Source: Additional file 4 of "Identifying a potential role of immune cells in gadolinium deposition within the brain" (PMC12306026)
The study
The authors ask whether human blood immune cells take up gadolinium-based MRI contrast agents, and how such cells behave at a laboratory model of the human blood-brain barrier under flow.

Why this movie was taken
It is an example of the flow assay with human CD8+ T cells, which in the paper's assay were activated for 5 days with anti-CD3/CD28. Whether these cells received contrast agent is not stated. The layer is brain microvascular endothelial-like cells made from human induced pluripotent stem cells, stimulated with TNFα and IFNγ for 16 h. Single panel, phase contrast, 10x, no fluorescence; one image every 10 s, clock in mm:ss at top left. T cells are superfused at 0.1 dynes/cm² for about 4 min (accumulation phase), then shear is 1.5 dynes/cm² (shear phase). Red arrow: flow direction. Coloured circles: the authors' marks on example T cells, one colour per behaviour. No scale bar is visible.

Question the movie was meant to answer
What do CD8+ T cells do on this endothelial layer under flow, at low and then higher shear?

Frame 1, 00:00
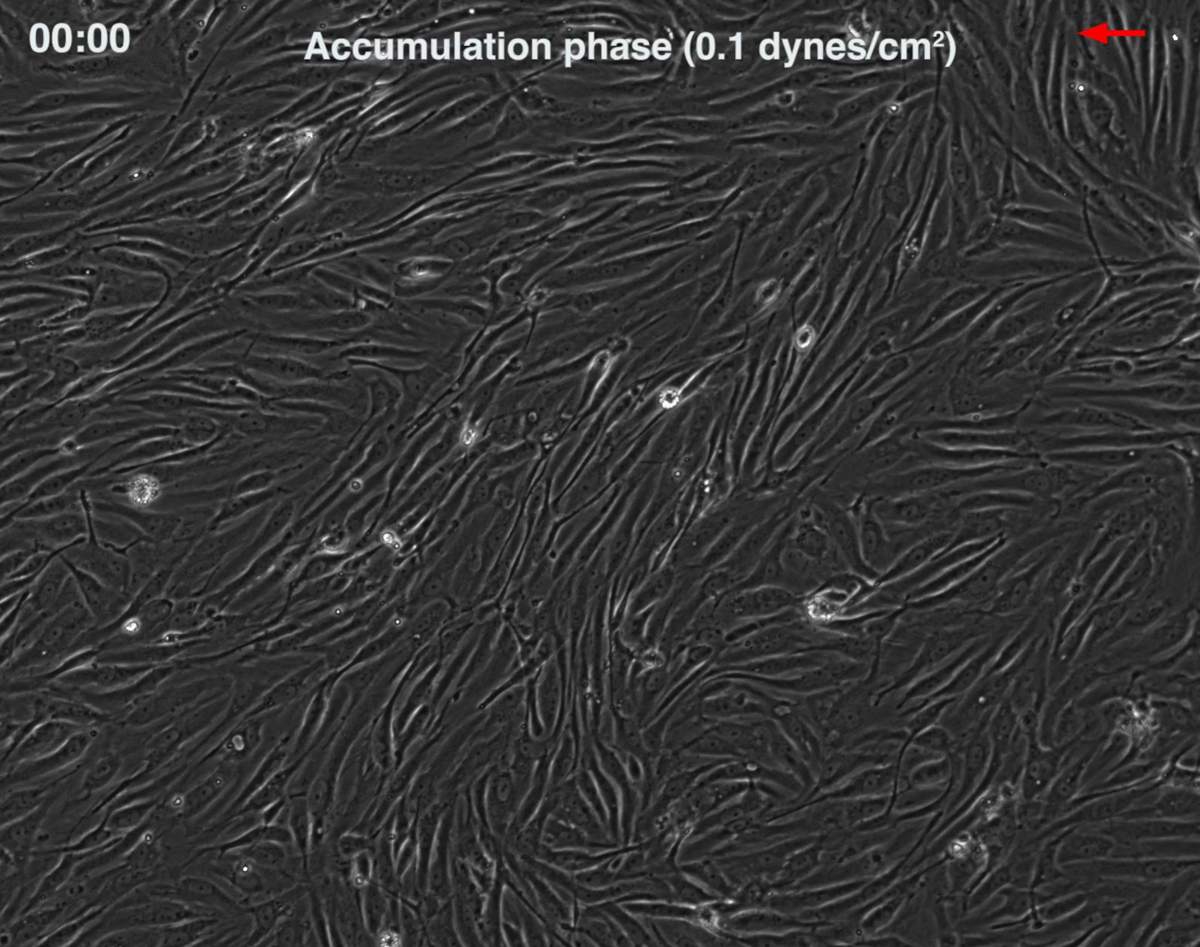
The system is a model of an inflamed blood-brain barrier: human endothelial-like cells form the vessel wall, and CD8+ T cells will pass over it in flowing medium. In other work, TNFα and IFNγ make such endothelium raise ICAM-1 and VCAM-1. Activated T cells bind these through the integrins LFA-1 and VLA-4, arrest, spread, crawl and sometimes cross the layer. None of these molecules is labelled here. The low shear gives T cells time to form bonds; the later fifteen-fold rise will test which bonds hold and how attached cells move under load.

At the start, the endothelium is essentially confluent, with thin, spindle-shaped cells packed side by side and no obvious large gaps. Neighbours align in local swirls whose directions differ across the layer, so their orientation probably comes from crowding and cytokine-induced elongation rather than from the flow.

T cells have not yet accumulated. The few scattered bright, rounded bodies, some granular or clustered, may be loosened or dying endothelial cells, and a single frame cannot exclude an early T cell. Phase contrast should help later: a T cell above the layer is typically bright, and it darkens as it flattens or slips beneath.

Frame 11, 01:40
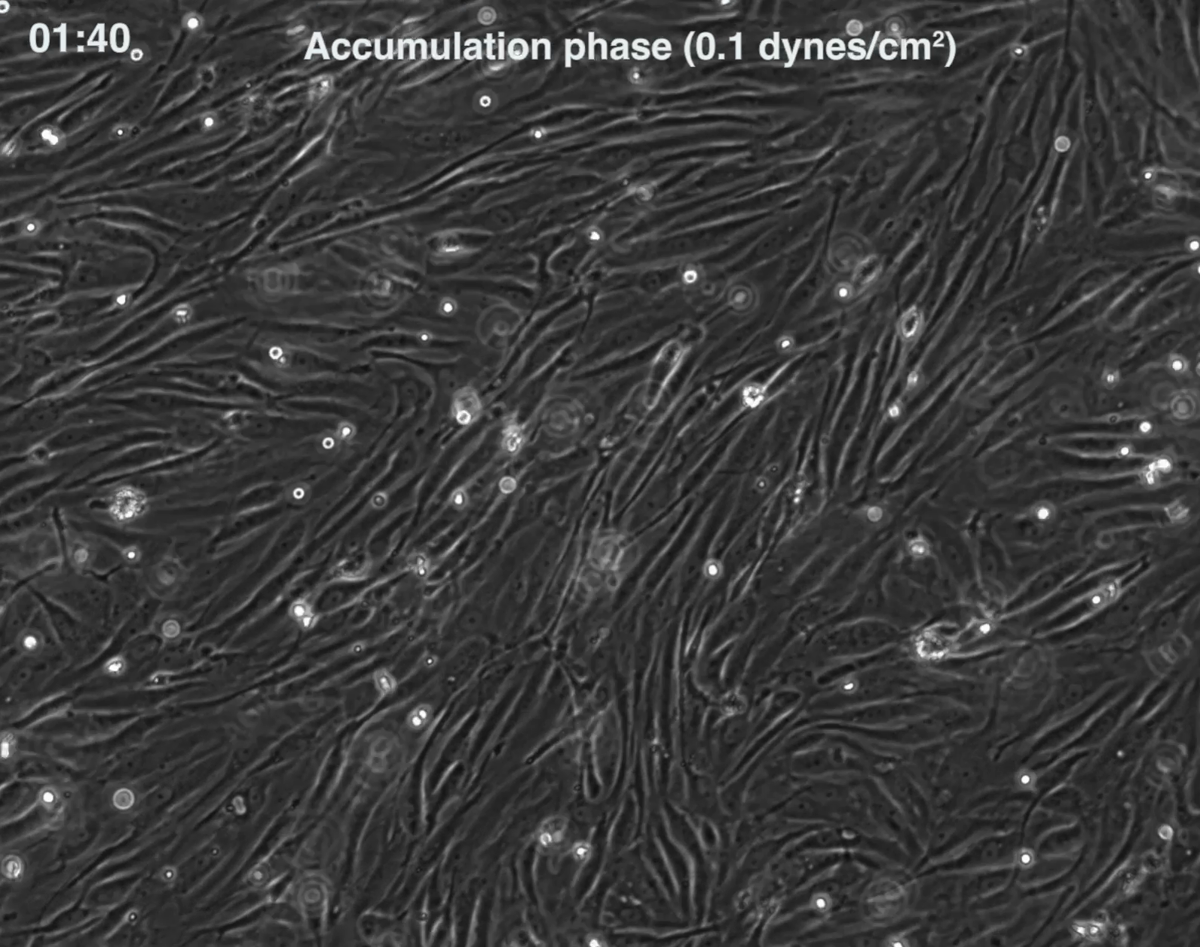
The CD8+ T cells have reached the barrier and are coming down onto the endothelium, and the first of them are already holding on. At about 00:50 they pass as faint streaks along the flow axis, too fast and too high to resolve. By 01:10 many are round, bright bodies scattered over the layer, so they have slowed; probably the flow eased while cells sank toward the wall. At 01:40 sharp, bright cells near the endothelium mix with blurred rings, which are cells still suspended above it.

For most T cells, contact is not yet arrest: they do not keep their place beside the same endothelial cells. Two on the left half do. One has held since 01:10 and by 01:40 is a dull, irregular ring, so it has probably flattened within about half a minute of landing; the other has held since 01:20. Free or weakly tethered cells can travel far in 10 s, so rolling and brief capture cannot be told apart here.

The endothelium stays confluent; its apparent spreading is image enlargement, not migration. The granular bodies seen earlier keep their neighbours, supporting their reading as damaged endothelial cells that preceded the T cells.

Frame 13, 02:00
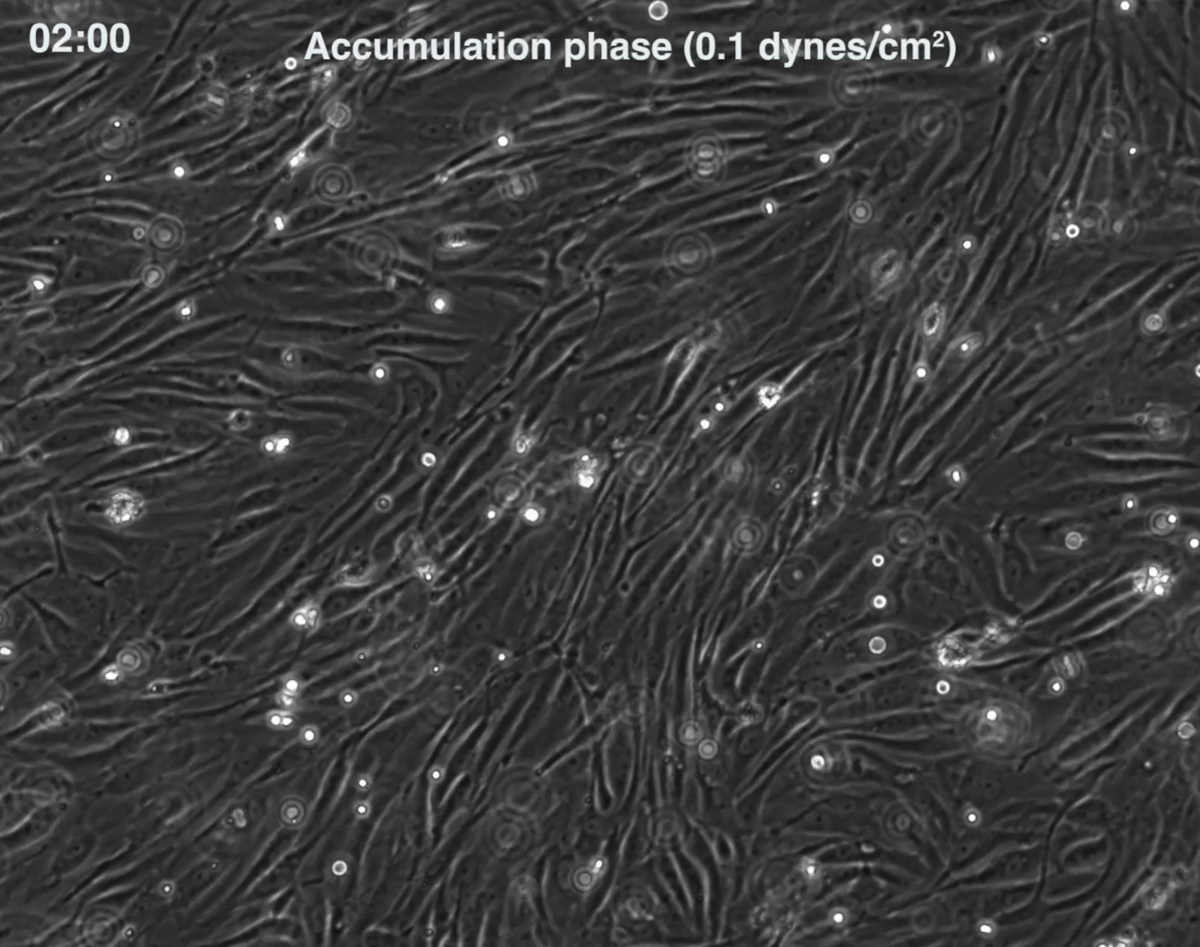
The first T cells are holding on to the endothelium, singly as well as in groups, while most of the population still drifts past. About one in seven of the newly arrived cells is at the same site 10 s later (7 of 52 between 01:50 and 02:00), far more than chance overlap would give. By 01:50 clumps of bright cells have appeared at several sites, and at 02:00 remnants of at least three remain beside the same endothelial cells. One of these, near the middle of the layer, came in with the T cells and was not there before. The clumps have changed shape or lost members, and T cells that had gathered around one granular endothelial body are largely gone, so much of the attachment is still weak and reversible.

Clumping may reflect LFA-1 and ICAM-1 bonds between activated T cells, or attached cells and sticky debris catching passing cells. Held groups therefore do not prove specific adhesion to the endothelium.

The single cells are better evidence. The two on the left half keep their places, one as a dull, flattened ring and the other dimming. No T cell has clearly crawled or crossed. Blurred rings show that more are still suspended, and the endothelial layer stays continuous.

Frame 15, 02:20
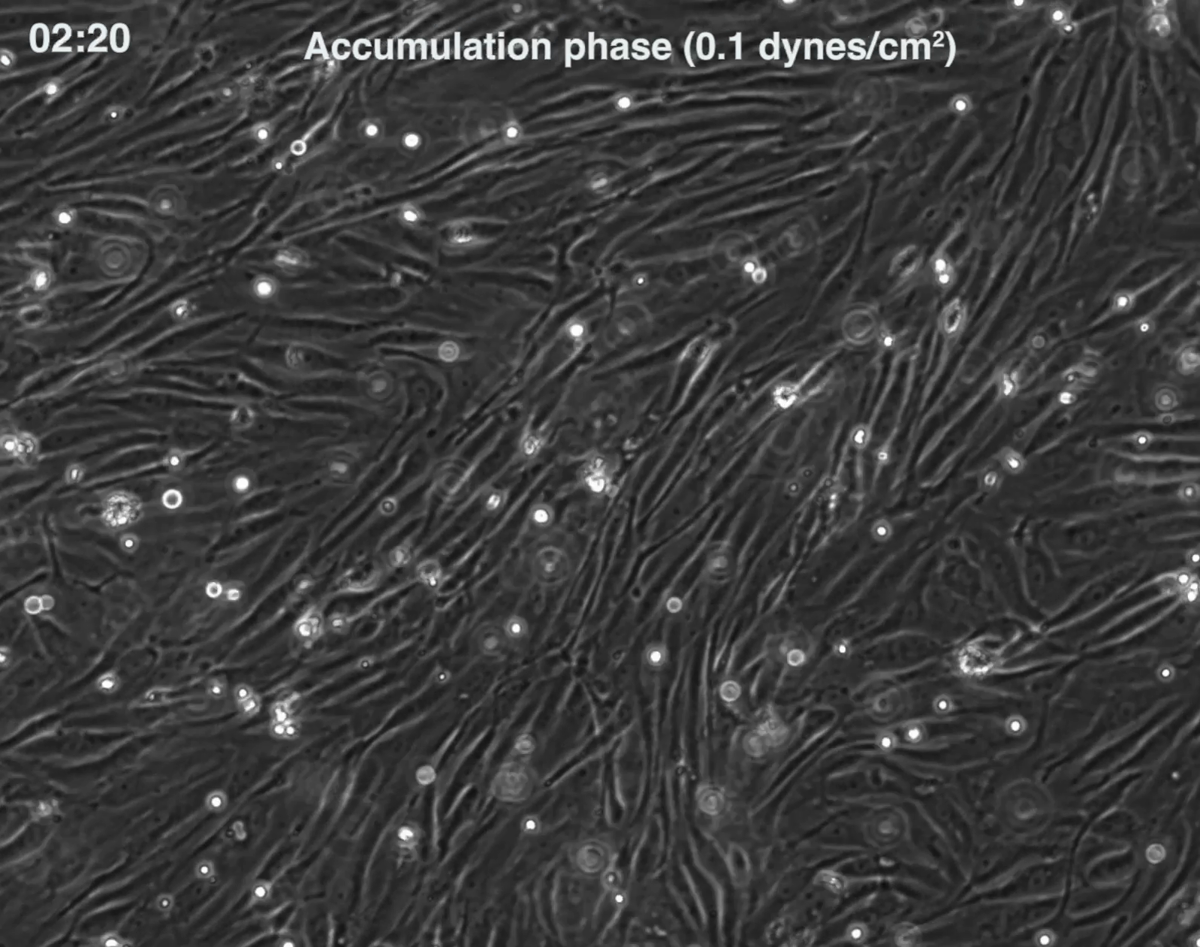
Single CD8+ T cells are now holding on to the endothelium at several separate sites, although they remain a minority: about 10 of 51 newly arrived cells keep their place between 02:10 and 02:20. One, near the middle of the layer, stays round and bright beside the same endothelial cells from 02:00 to 02:20. The two early arrivals on the left half have now held for about a minute. This suggests bonds that last tens of seconds or more at low shear, probably integrin-mediated, though the movie cannot identify the molecules. It is stronger evidence for attachment to the endothelium than the clumps are, although a sticky patch of debris remains possible for any one cell.

Several small groups also keep their sites while members around them change, so capture and release continue together. Elsewhere a row of three round cells and a separate pair are gone within 10 s, and new round cells lie in other places. Most contacts are therefore still brief or absent.

The held cells differ in state. The central one remains round, so it has arrested without visibly spreading, whereas the two on the left are dull and flattened. None has clearly crawled or crossed. Cells continue to arrive from suspension, and the endothelium stays continuous.

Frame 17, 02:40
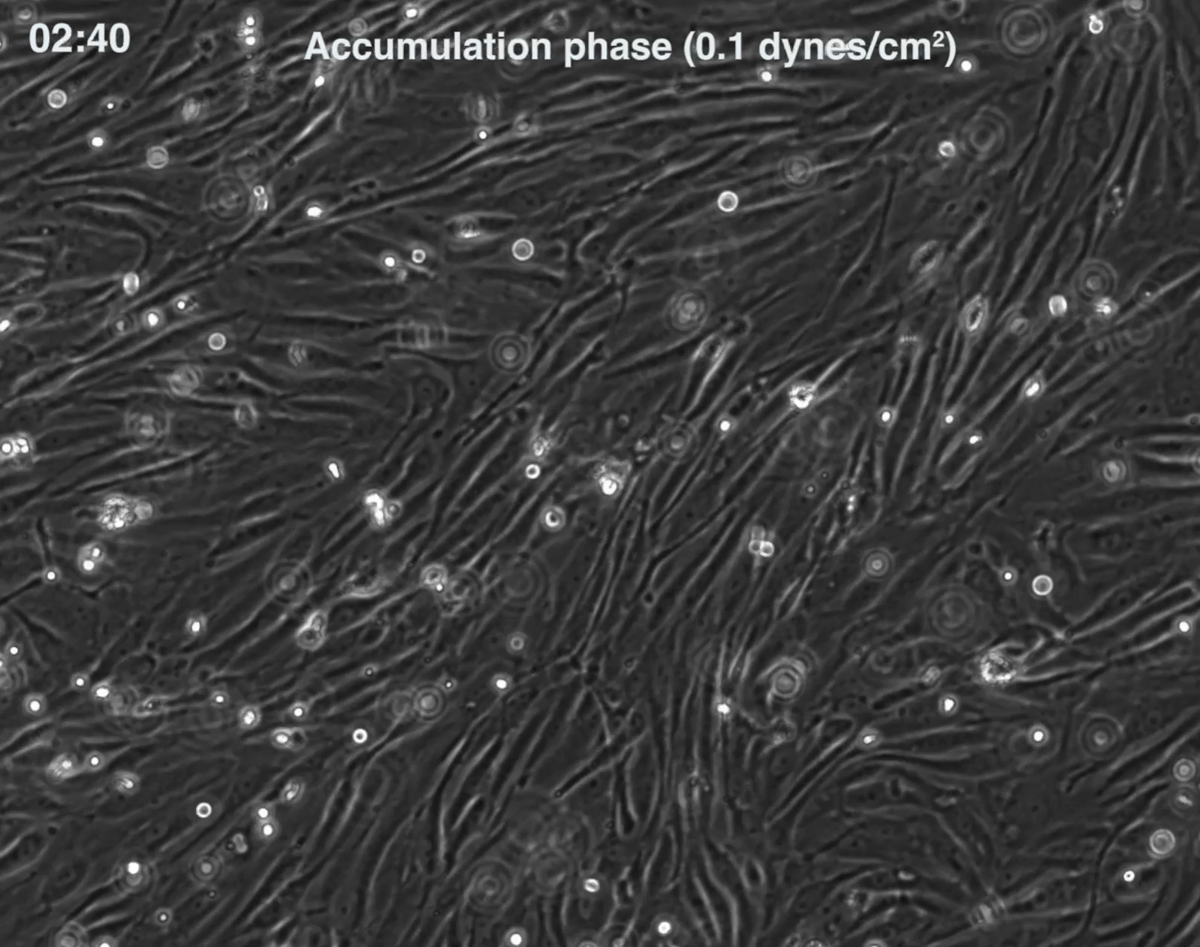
Individual arrests are lasting longer, and some held T cells are spreading while shear is still low. The single CD8+ T cell near the middle of the layer has kept its place beside the same endothelial cells for about 40 s. A second T cell, close to a granular endothelial body, and two near a shrinking clump have also held their sites since 02:20. Contacts lasting this long fit multiple bonds forming at low shear, probably through integrins, although sticky debris could still hold some cells.

The nearby clump has lost most of its members, while a new one has appeared elsewhere beside different endothelial cells. Single cells can therefore outlast neighbouring groups, which makes T cell-to-T cell clumping less likely as the only cause of retention.

The central T cell has changed from an evenly bright sphere to a bright ring with a duller centre. The two earliest arrivals on the left half have been dull, irregular rings for longer, so this is probably early flattening rather than a shift in focus, since round cells nearby stay bright. No T cell has clearly crawled or crossed. Most still change position within 10 s (10 of 65 held between 02:20 and 02:30), and blurred rings show that more are arriving above a continuous endothelium.

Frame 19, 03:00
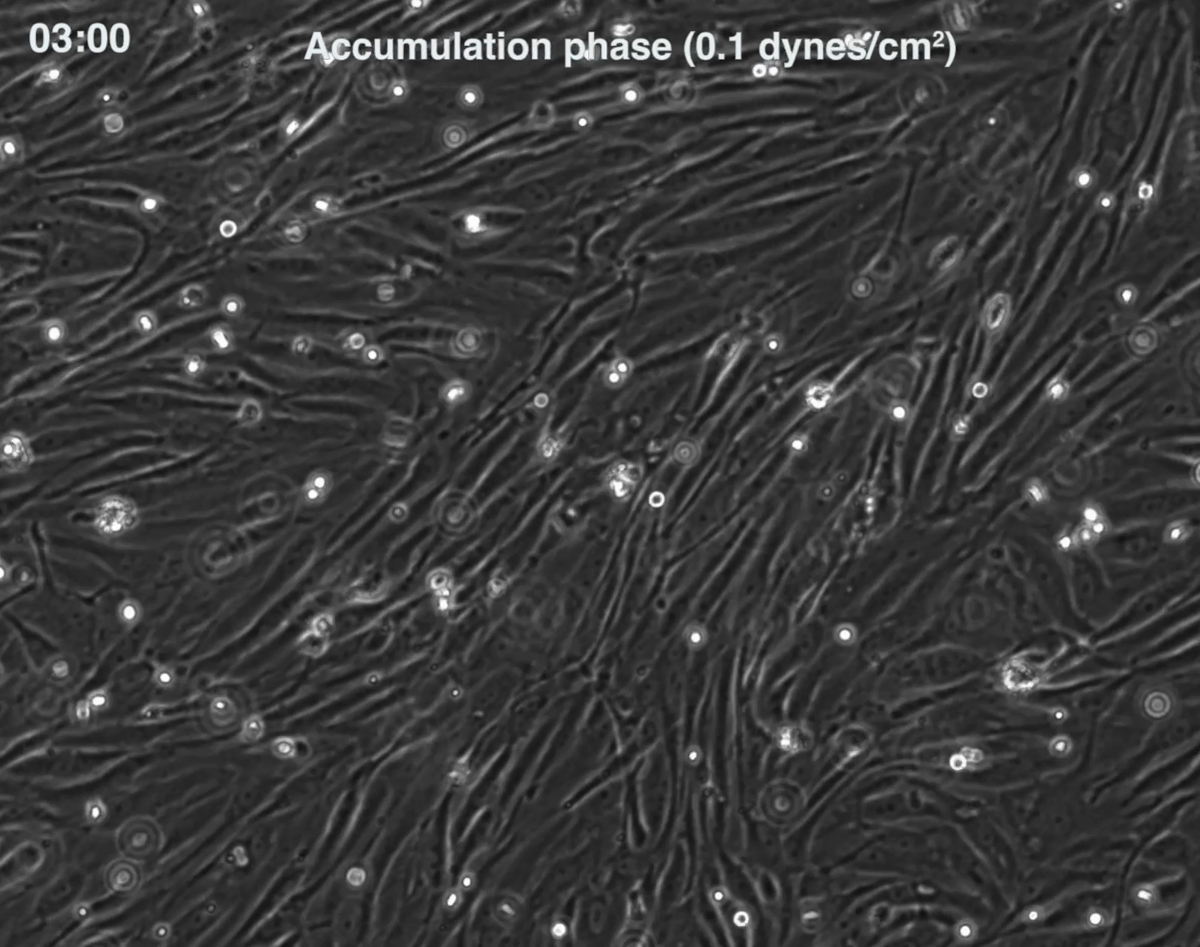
Durable arrest is now spreading from a few CD8+ T cells to several single cells on different parts of the endothelium: 17 of 56 newly arrived cells keep their place between 02:50 and 03:00, compared with about 10 at 02:20. A row of three keeps its spacing and its endothelial neighbours through all three time points. Separate cells holding separate sites points to bonds with the endothelium, probably through integrins, more than to clumping.

The first held T cell near the middle has reached about a minute. It becomes two-lobed at 02:50, and a dim, irregular body occupies its place at 03:00. With the dull, flattened cells already held on the left half, this fits flattening, though loss of the cell, leaving a remnant, is possible.

Selection is still harsh. The clump left of centre has gone, while a new one has formed elsewhere. One site held a cell at 02:40, was empty at 02:50 and was occupied again at 03:00, so replacement can mimic arrest. One of the early left-half cells has shifted by less than a cell diameter, too little to call crawling. No crossing is visible, and the endothelium remains continuous.

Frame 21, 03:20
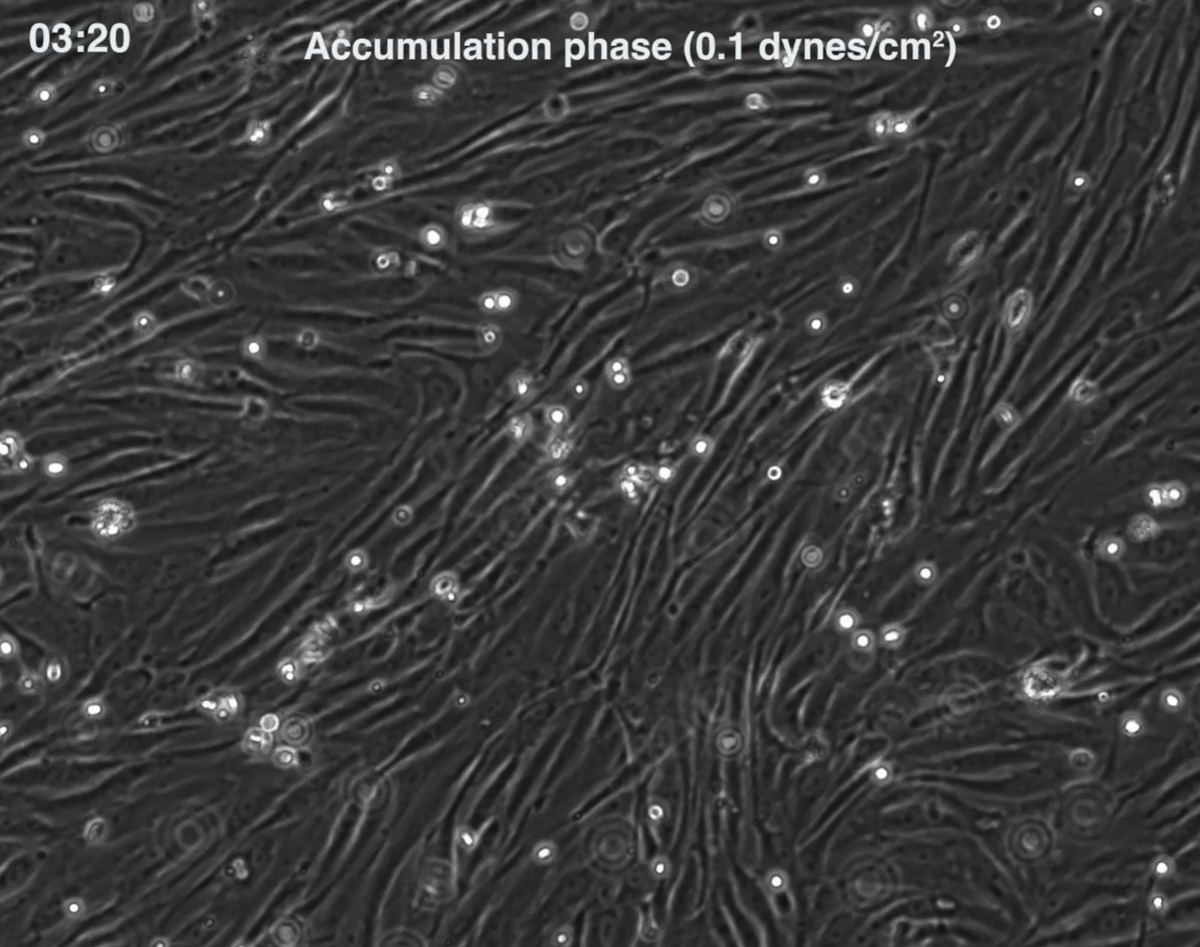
The CD8+ T cells are building up arrest one cell at a time, while capture and release continue around them. Single cells remain beside the same endothelial neighbours from 03:00 to 03:20 at several separate sites, including one low on the right half of the layer that two new cells have now joined. This supports bonds with the endothelium, probably integrin-mediated, rather than clumping alone.

The earlier row of three, low on the left half, holds throughout, and its members are changing state: the middle cell fades to a dull ring by 03:10 and the third lies against a dark, rimless body, while the first stays bright. New cells crowd in beside them at 03:20. T cells that gather on the large granular body at 03:10 are gone 10 s later, whereas more have collected around two bodies near the centre, one of them a clump that arrived in the flow at 01:50. Held cells or sticky debris may be catching newcomers.

One of the two earliest held cells on the left half, now a dull ring, has moved about one cell diameter from its landing site, mostly against the flow. This may be the start of crawling, because drag would carry it the other way. No crossing is clear, and the endothelium remains continuous.

